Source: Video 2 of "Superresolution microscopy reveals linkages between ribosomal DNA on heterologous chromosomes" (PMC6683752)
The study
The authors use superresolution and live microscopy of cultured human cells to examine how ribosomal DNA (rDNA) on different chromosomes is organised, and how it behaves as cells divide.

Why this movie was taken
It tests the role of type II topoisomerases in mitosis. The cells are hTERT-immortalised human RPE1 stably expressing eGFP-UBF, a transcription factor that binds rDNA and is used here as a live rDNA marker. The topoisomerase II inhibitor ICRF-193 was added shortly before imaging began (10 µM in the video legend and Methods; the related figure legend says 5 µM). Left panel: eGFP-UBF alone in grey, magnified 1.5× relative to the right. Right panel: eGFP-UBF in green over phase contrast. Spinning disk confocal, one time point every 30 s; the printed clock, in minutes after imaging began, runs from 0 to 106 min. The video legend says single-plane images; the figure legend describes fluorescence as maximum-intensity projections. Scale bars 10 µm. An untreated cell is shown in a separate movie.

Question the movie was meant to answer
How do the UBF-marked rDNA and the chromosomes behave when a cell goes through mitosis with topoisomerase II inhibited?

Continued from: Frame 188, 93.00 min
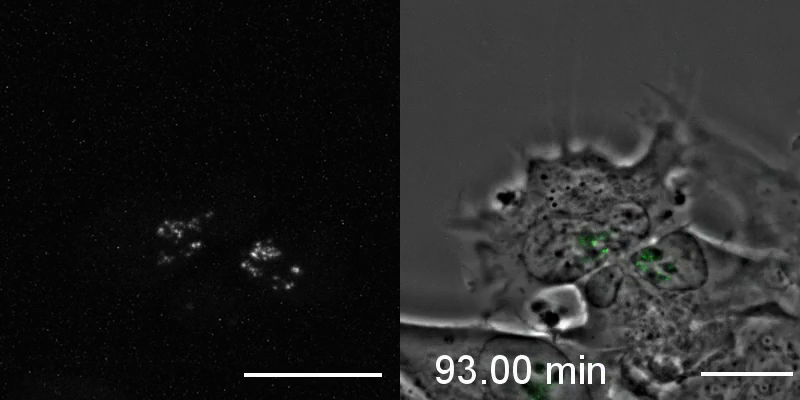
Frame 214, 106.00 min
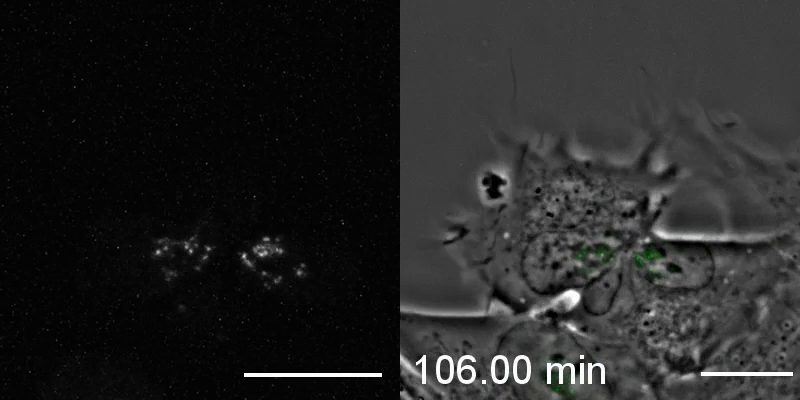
The daughters end the movie in interphase with misshapen nuclei still drawn toward one site, so the failed segregation has not been repaired. The smaller nucleus lengthens and flattens to about 8.5 by 5 µm, and the UBF-free body stretches into a teardrop about 5.5 µm long. Both taper toward the narrowing end of the larger nucleus, and the UBF groups remain about 6.5 µm apart on the facing sides. This convergence strengthens the case for a persistent chromatin tether, though no bridge is visible and respreading could also deform the nuclei.

UBF foci persist around dark patches in the smaller nucleus. The larger nucleus opens its UBF group into a looser arc, consistent with continuing nucleolar rebuilding.

The daughters' boundary fades from about 95 min, first beside the UBF-free body, and is hard to follow by about 100 min. Its earlier sharpness was therefore weaker evidence against regression than I suggested; flattening could also erase it, and completed abscission remains unproven.

Overall, this cell aligned its chromosomes and exited mitosis without normal rDNA separation, as expected if topoisomerase II must resolve sister linkages. One cell cannot distinguish rDNA-specific links from genome-wide entanglement.

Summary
UBF stays on active rDNA through mitosis, so it marks most acrocentric short arms. Topoisomerase II normally removes the DNA intertwines that hold sisters together; cohesin cleavage alone cannot. With ICRF-193 present, this cell compacts its UBF strings into dense foci by about 3.5 min, rounds up, and aligns its chromosomes by 20 min. It holds metaphase until about 37 min, no longer than the study's untreated cell. It then narrows and furrows from 40.5 min, but no paired UBF sets move poleward. The dark chromosome band splits only locally, by 2 to 2.5 µm near one flank, and nearly rejoins by 43.5 min. By 46 min the neck is thin and the visible rDNA lies in one daughter, about 3 µm from the neck. From 51 to 57.5 min the rDNA loosens and extends across the division site. From 59 to 65 min it is steadily drawn into two groups, probably by the respreading daughters, while a large nucleus probably reforms in one daughter from about 60 min. Two UBF-containing nuclei of different size and a UBF-free body result, nucleoli apparently rebuild by 93 min, and the nuclei remain misshapen and drawn toward one site at 106 min.

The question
The movie answers partly. rDNA and chromosomes condense further, align and hold a plate, but normal sister separation fails, while cytokinesis and mitotic exit proceed. The key frames are 39.5 to 46.5 min, when the cell furrows around rDNA that spans under 2 µm along the spindle; in the untreated cell the two rDNA sets were already about 9 to 10 µm apart when a furrow appeared. From 57.5 to 70 min, chromatin spans the division site and is split late, with roughly 40:60 of the displayed UBF signal on the two sides. This is what persistent sister intertwines would produce. A cell given a second inhibitor, dexrazoxane, also furrows around unseparated rDNA. The movie does not show DNA links directly, prove cohesin cleavage, or distinguish rDNA links between different chromosomes from genome-wide sister entanglement. It shows one cell, and defocused rDNA could be missed.

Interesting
First, the furrow ingresses without waiting for segregation (40.5 to 46 min), then a contact about 3 to 4 µm wide persists around chromatin (57.5 to 59 min). Ingression is clear; stalled closure is a moderate-confidence guess. Image membrane, midbody and histone markers, with and without Aurora B inhibition, which relaxes the abscission checkpoint.

Second, the rDNA is drawn into two groups between 59 and 65 min, after spindle disassembly would be expected. Respreading may pull chromatin apart or break it; my confidence is moderate for pulling and low for breakage. Block spreading or contractility, and image 53BP1 for DNA damage and PICH or LAP2β for bridges.

Third, the UBF-free body and both nuclei taper toward one site (93 to 106 min). The shapes are clear; a chromatin tether is only probable, since crowding could do the same. Use DNA and lamin labelling in three dimensions, cut the convergence point by laser and look for recoil, and test for acrocentric chromosomes in the UBF-free body by FISH.

